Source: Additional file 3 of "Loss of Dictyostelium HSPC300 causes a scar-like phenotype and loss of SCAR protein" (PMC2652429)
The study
SCAR/WAVE proteins link signalling to actin polymerisation and work in a five-membered complex that includes the very small protein HSPC300. The authors disrupt the hspc300 gene in Dictyostelium discoideum and compare the mutants with wild-type and scar null cells in several assays, including migration, growth and development.

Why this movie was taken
It is the wild-type reference for the migration assay; scar null and hspc300 null cells were filmed in companion movies. Vegetative wild-type cells (the parental line for the mutant is NC4A2) migrate under a thin layer of agar in a gradient of the attractant folate. Single panel, phase contrast, no fluorescent marker; cells appear dark with bright halos. The direction of the gradient is not marked in the frames. 40 frames; the caption gives one frame every 30 s, played at 10 frames/s, but the methods say every 10 s, so the interval is uncertain. No clock or scale bar is visible.

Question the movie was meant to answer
How do wild-type cells move and change shape under agar in a folate gradient?

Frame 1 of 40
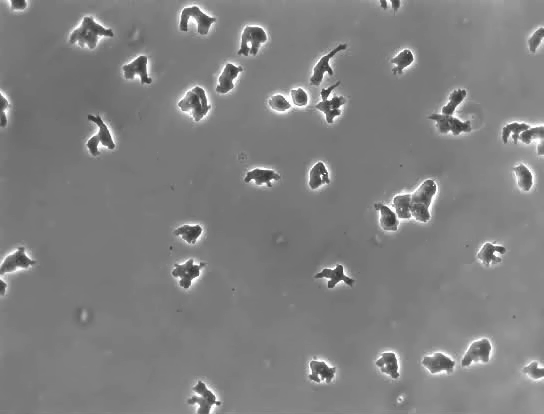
These are vegetative *Dictyostelium* amoebae, single-celled bacterial hunters for which folate released by bacteria serves as a food cue. From other work, a G-protein-coupled receptor detects folate and biases where actin assembles. The SCAR complex, which includes HSPC300, activates Arp2/3, and the resulting branched actin pushes out pseudopods; myosin II contracts the rear and sides and helps retract old protrusions. The agar overlay squeezes the cells flat, so each outline reports the balance between protrusion and retraction. This wild-type movie sets the standard for how an intact SCAR complex shapes and drives cells, against which the mutants can be judged.

The cells are already spread and strongly protrusive, since most have irregular outlines with several lobes rather than smooth discs. Several, including an arch-shaped cell, pair a broad convex edge with short projections on the opposite side, which suggests front–rear polarity. The projections could be new pseudopods or retracting remnants, and one still cannot separate them or establish the folate direction. One cell is drawn out into a long, thin extension, while two adjacent compact, bright-rimmed cells are probably less flattened, possibly recently divided. Most cells are separate, though a few touch, so much of this shape variety must arise within individual cells.

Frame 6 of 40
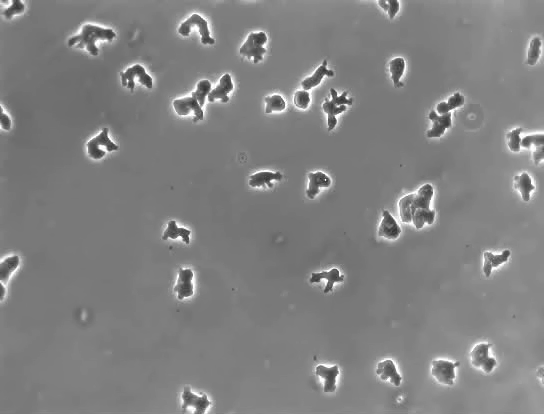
The cells are remodelling and already travelling together: protrusions turn over within five frames while most cell bodies shift by only about a fifth of a cell length, yet nine in ten of the separable cells move toward the same side of the field. Fixed debris stays put, so this is cell migration rather than stage drift. A directional bias, probably folate, is therefore present from the start, although it is slow beside the shape changes.

Retraction is clear in the cell with the long thin extension, which draws it in as its body shifts the opposite way, so that extension was probably a trailing process hauled in by myosin II. A multi-lobed cell lower down loses its side lobes and becomes a compact column, and the arch-shaped cell lengthens one limb while remaining arched. Such simultaneous growth and loss fits SCAR-driven actin assembly at competing sites, though no actin is labelled here. Elsewhere, one broad body with a dark curved bar resolves into two overlapping cells sliding apart, so not every new lobe is a pseudopod.

Of the two compact cells, one now has small corner projections and has moved slightly away from the other, which stays round; this fits re-spreading, but does not prove recent division.

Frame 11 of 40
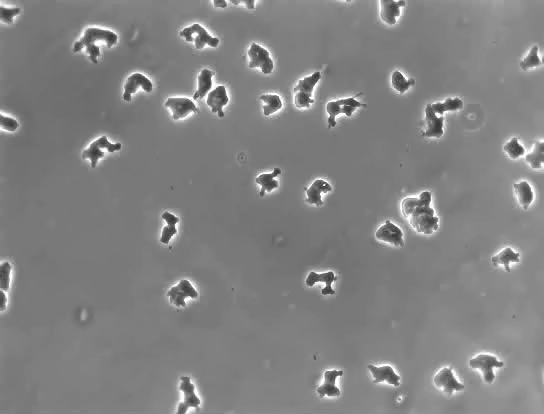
The cells keep their common bias while their shapes turn over: most cell bodies again shift about a sixth of a cell length toward the same side of the field as before, and fixed debris stays put. This could be folate steering, but the gradient is unmarked and about one cell in five goes the other way in this interval.

Cells still reshape faster than they travel. The compact column has broadened again and regrown lobes, so compaction is a reversible phase. One arched cell loses the short projections from its concave side and becomes a smoother crescent, which suggests that those, at least, were remnants being cleared. An elongated cell draws in its narrow end and uncovers a faint thread there, which could be a retraction fibre or fixed debris. By contrast, the most branched cell gathers its lobes into a longer process with thin spikes.

The same elongated cell pushes its front against the remaining round cell and starts to overlap it. The round cell extends a few small spikes on one side but keeps its compact, bright-edged outline, so it has not yet re-spread. A cluster of three cells loosens, so these contacts appear transient.

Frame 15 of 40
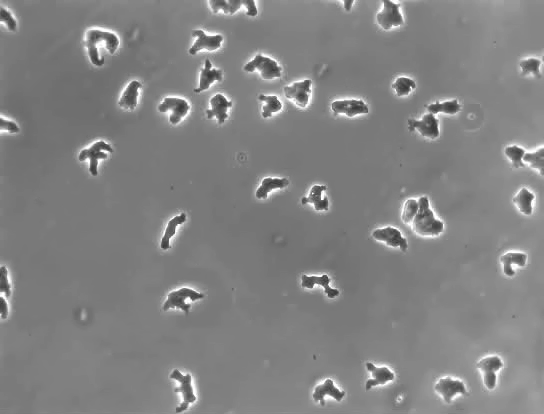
The cells are steering by choosing among competing pseudopods. In one waisted cell, the upper lobe widens into a T, then one arm is kept and the other withdrawn, leaving a long, narrow body. A nearby cell draws in its knobbed process as a new point grows beside it and becomes the extended end. This fits protrusion splitting, with actin assembly sustained in one branch and lost in the other; folate could bias that choice. In other Dictyostelium work most new pseudopods arise by splitting of old ones, and selection among the daughters contributes to steering (PMC3096608).

The common drift continues by about a sixth of a cell length and is shared by nearly every cell, with at least one moving the opposite way. Lobes often lie on the advancing side: a T-shaped cell extends its stem while its arms shrink. Some concave-side projections are therefore probably new pseudopods, so a smooth convex edge need not be the front.

The most branched cell clears its spikes into a slab, and two touching cells separate. The elongated cell now lies largely across the compact round cell, whose outline stays visible within the joint body, so this is overlap rather than fusion.

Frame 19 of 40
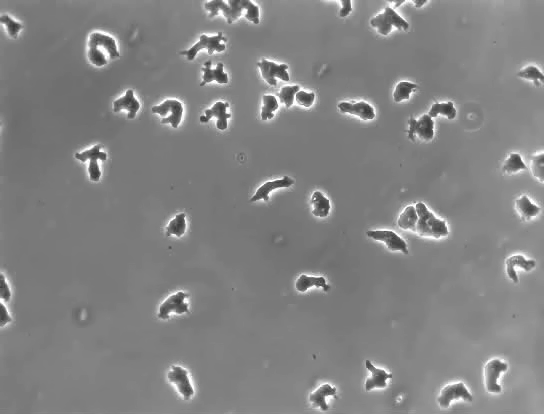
The cells convert some pseudopods into new body and empty others, which links their shape changes to movement. In one T-shaped cell the stem swells as the arms shorten, and in another cell a narrow lower lobe widens until head and stem merge into one slab. Cytoplasm has probably flowed into the winning protrusion while cortical contraction cleared its rivals. Both lobes point along the common drift, which continues by a fraction of a cell length with sideways motion still mixed.

Choices are not lasting, however. The long, narrow cell left by arm selection thickens in its middle, then draws in its lower end, the one facing the drift, and becomes compact, moving briefly against the drift. Meanwhile three other cells grow tapered tips sideways, and the arched cell curls almost into a ring.

One apparent body resolves into two touching cells within four frames. These are the elongated cell and the compact round cell it had been lying across; they were separate at the start, so this is overlapping neighbours parting rather than cytokinesis. The compact cell comes out still small and rounded.

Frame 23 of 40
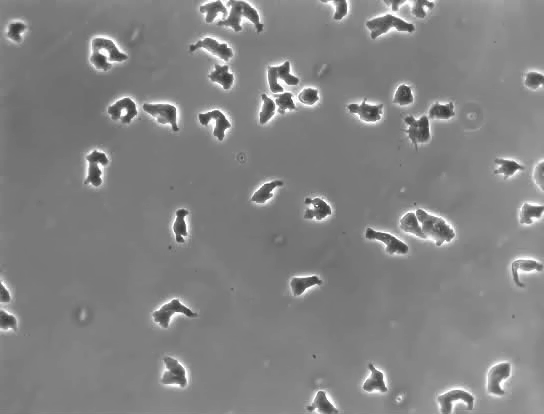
Cells now close gaps as well as opening them, so some competing pseudopods are merged rather than withdrawn. In one hooked cell, paler cytoplasm gradually fills the notch between two arms until they form a single wedge, which suggests that a thin protrusion spread between them. The small neighbour beside it draws in its outer knob while its limbs bend together around a bright gap, much as the arched cell did. Elsewhere the reverse happens: a blocky cell opens a deep notch, leaving diverging arms.

Loss can be abrupt. The slender crescent holds its sideways tip for several frames, then shortens it sharply in the last one as the body thickens while the opposite end stays put, probably through myosin-driven retraction once adhesion gives way. The T-shaped cell withdraws one arm and becomes nearly columnar, continuing along the drift, which is slow but shared by almost every cell. The long cell that had compacted now lengthens again, with a knob at its rear and a new lobe along the drift.

A large spread cell also lengthens thin spikes, probably filopodia, although some could be retraction fibres.

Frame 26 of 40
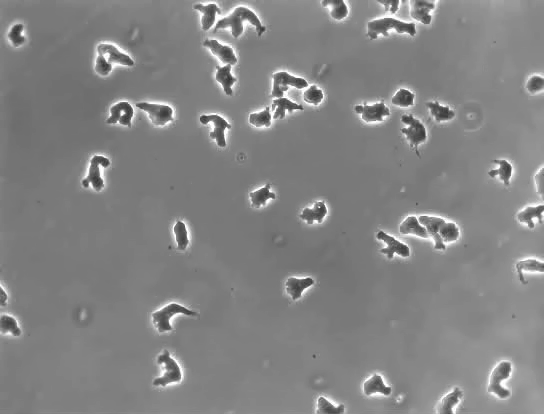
Several cells are now clearing their tails, the contraction half of the migration cycle, and their bodies shorten as a result. The narrow cell that had compacted and re-extended absorbs its last trailing knob while its leading end keeps advancing along the common drift. An elongated cell near the upper cluster hauls in its narrow tail, but another cell's tail shortens with little frontal advance and a new side lobe. Rear retraction and forward protrusion therefore appear only loosely coupled; myosin II probably drives the retraction. The T-shaped cell that became columnar, by contrast, keeps its hooked rear and forks its advancing end into two lobes.

The merged wedge supports the web-filling reading: its pale middle darkens as one flanking arm is withdrawn, so cytoplasm has probably thickened the new sheet. The slender crescent finishes shortening its tip and grows a side lobe, and an arch leaving the field along the drift draws in the limb that remains in view.

Within the large paired cell, where internal borders were visible from the start, one now sharply outlines a rounded part. It could be a third, overlapping cell or a deep constriction; division is not established.

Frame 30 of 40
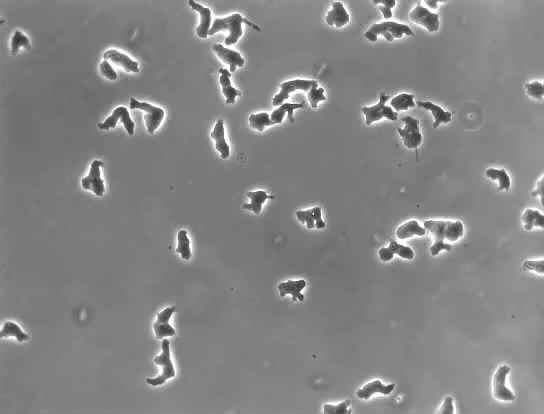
The cells are now reorienting, changing which part leads by adding one lobe or emptying another. A wedge-shaped cell, whose broad side had led away from its narrow tail, pushes a new lobe almost at right angles and becomes an elbow with the old tail still attached. Its near-ring neighbour reopens into a chevron, so curling was reversible. Both its limbs lengthen along the common drift and probably remain competing fronts, leaving the cell split but barely travelling.

A hooked cell resolves such competition: it absorbs its side arm within about two frames, then continues as a single column along the drift. Near the field edge, an arched cell thins one limb to a fine process as cytoplasm probably returns to its body. The shared drift holds the steady pace it has had throughout, about 4% of a cell length per frame, consistent with a continuous folate bias, though sideways motion persists.

The large spread cell's spike persists on the drift-facing side and its tip advances slightly, favouring a filopodium over a retraction fibre. The internal border in the paired cell fades, giving no support for division.

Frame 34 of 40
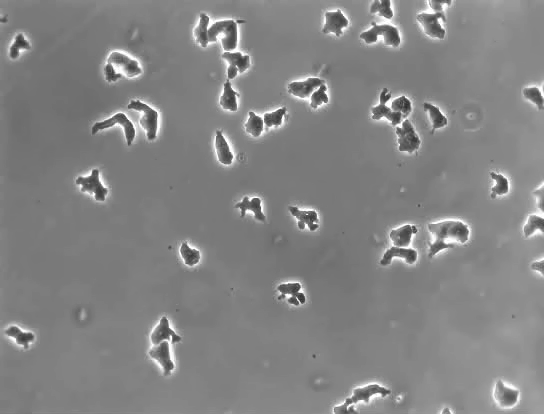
Several cells now empty losing protrusions and gather into compact bodies, a consolidation phase that redistributes cytoplasm more than it moves the cell. A large arched cell withdraws one limb in stages and then shortens into a spindle, while the forked cell nearby loses one prong early and keeps the other until the last frame. Sequential loss suggests that each protrusion is controlled locally, probably by loss of actin assembly followed by myosin-driven retraction.

Not every cell resolves its competition. The chevron stretches into a long boomerang with one limb along the drift and the other increasingly sideways, so folate bias, if present, does not suppress off-axis pseudopods. A smaller branched cell withdraws a sideways point, then grows a new limb obliquely along the drift.

The large spread cell loses its long spike, consistent with a transient filopodium. Two other cells carry rounded knobs separated by narrow clefts; these could be blebs or lobes left by uneven retraction. Net drift stays slow, about a sixth of a cell length, but all the cells that can be followed share it.

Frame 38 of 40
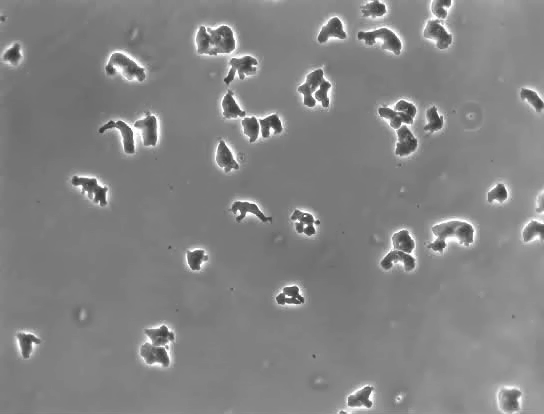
The cells are now settling several contests in favour of the common drift, by stretching one protrusion and starving another. The boomerang-shaped cell, unresolved in the last note, thins its sideways limb to a slender tail while the drift-directed limb stays thick and advances. Its neighbour absorbs a trailing hook in about two frames and becomes a broad column. The smaller branched cell flattens its rear knobs and extends its new oblique limb, becoming long and thin. Cytoplasm is probably being pushed from contracting regions into lobes where actin assembly persists.

New choices also keep appearing. A large paired cell swings its long axis toward the drift and divides its advancing side into lobes, two arched cells keep competing limbs, and one touching cell near the lower field edge withdraws its drift-facing tip and widens sideways. Any folate bias thus favours some protrusions without imposing a single stable front.

The clefted knobs persist or reshape over several frames in one cell, making lobes more likely than brief blebs.

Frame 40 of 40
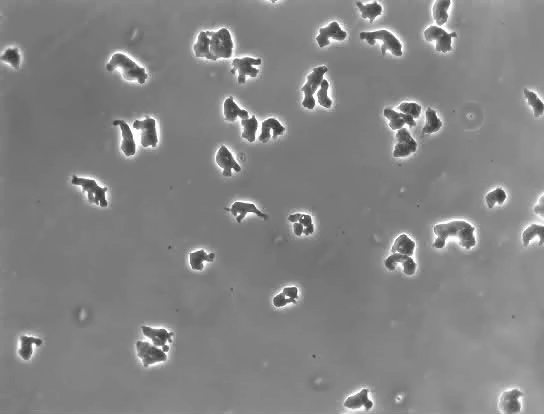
The cells end the movie still turning pseudopods over, with retraction prominent in this last interval. The boomerang-shaped cell finally settles its contest: it hauls its thin sideways tail down to a short hook over two frames while its thick, drift-directed body advances slightly. A branched cell holds a thin leg on its drift-facing side for one frame, then loses most of it abruptly in the last, probably when adhesion gives way to myosin-driven contraction, so even a protrusion pointing along the drift can be discarded. A large arched cell similarly clears the ragged spikes from one limb but keeps both limbs.

Protrusion continues elsewhere. A compact cell lengthens a sideways knob, and a wedge-shaped cell pushes a narrow lobe against its neighbour. The clefted cell drops a side knob but keeps its rounded lobes, again arguing against brief blebs.

These wild-type cells thus move by repeatedly making, selecting and retracting pseudopods, and they travel slowly but with a consistent shared direction from the first frames to the last. That this drift is folate chemotaxis remains an inference, and SCAR's contribution needs the mutant movies.

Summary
Dictyostelium* amoebae crawl by assembling actin into pseudopods and contracting whatever loses the competition. From other work, the SCAR complex activates Arp2/3 at protrusions and myosin II drives retraction; neither is labelled here. The 39 intervals span about 6.5 min at 10 s per frame or 19.5 min at 30 s. The cells start spread and lobed, and they share a direction of travel from the first interval (frames 1–6, about 0.8 or 2.5 min): in every stretch examined, about 80–100% of separable cells shift toward the same side, at about 4% of a cell length per frame, with almost no average sideways motion. Around frames 15–23 (2.3–3.7 or 7–11 min) they split protrusions, keep one arm, withdraw others, or fill gaps between them. From frames 26 to 40 they repeatedly clear tails, reorient and consolidate. Steps between notes were small, but over the movie cells move about one to three cell lengths, some largely sideways. Arched, branched and compact shapes interconvert, so they are phases of one cycle rather than fixed cell types.

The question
Largely. The movie clearly shows how the cells change shape: they extend several pseudopods, thicken one and withdraw others, with no lasting single front. Frames 11–15 show splitting and selection, 23–26 gap filling and tail clearance, and 34–40 a boomerang-shaped cell resolving two rival limbs. They also move directionally: a slow, steady drift is shared by most cells while fixed debris stays put. Both companion folate movies drift toward the same side, which fits a common gradient. Because that gradient is unmarked and no folate-free control is shown, chemotaxis remains an inference. The uncertain interval and missing scale prevent a reliable speed. In their companion movies, scar null and hspc300 null cells have smoother, less lobed outlines, which fits a SCAR role in making these lobes, but one movie each cannot settle it.

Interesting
First, arched cells seldom turn their concave side away from the drift. Over all frames, about 40% of deeply concave outlines face along it and about 6% against it, the rest sideways, and this is visible from frame 1. Paired limbs may be a split front, though some early concave-side projections were retracting remnants. I am fairly confident of the pattern, less of its cause. Scoring arch orientation with and without folate, then reversing the gradient, would test it.

Second, one hooked cell fills the notch between two arms (frames 19–26), whereas a near-ring cell reopens (frames 23–30). Rival pseudopods may sometimes fuse their sheets instead of competing. The filling is fairly clear; its mechanism is a guess. Imaging LimE and a membrane marker at high speed would help.

Third, cells slide across one another and part again: an elongated cell covers a compact round cell and they separate as two (frames 6–19). Such overlaps can mimic division or new lobes. The event is clear; why the round cell stays compact is not, and a nuclear marker would show whether it had recently divided. Separately, two cells carry rounded lobes divided by narrow clefts late on (frames 34–40). Persistence argues against brief blebs, but confidence is low; confocal sections with actin and myosin II markers would distinguish the options.

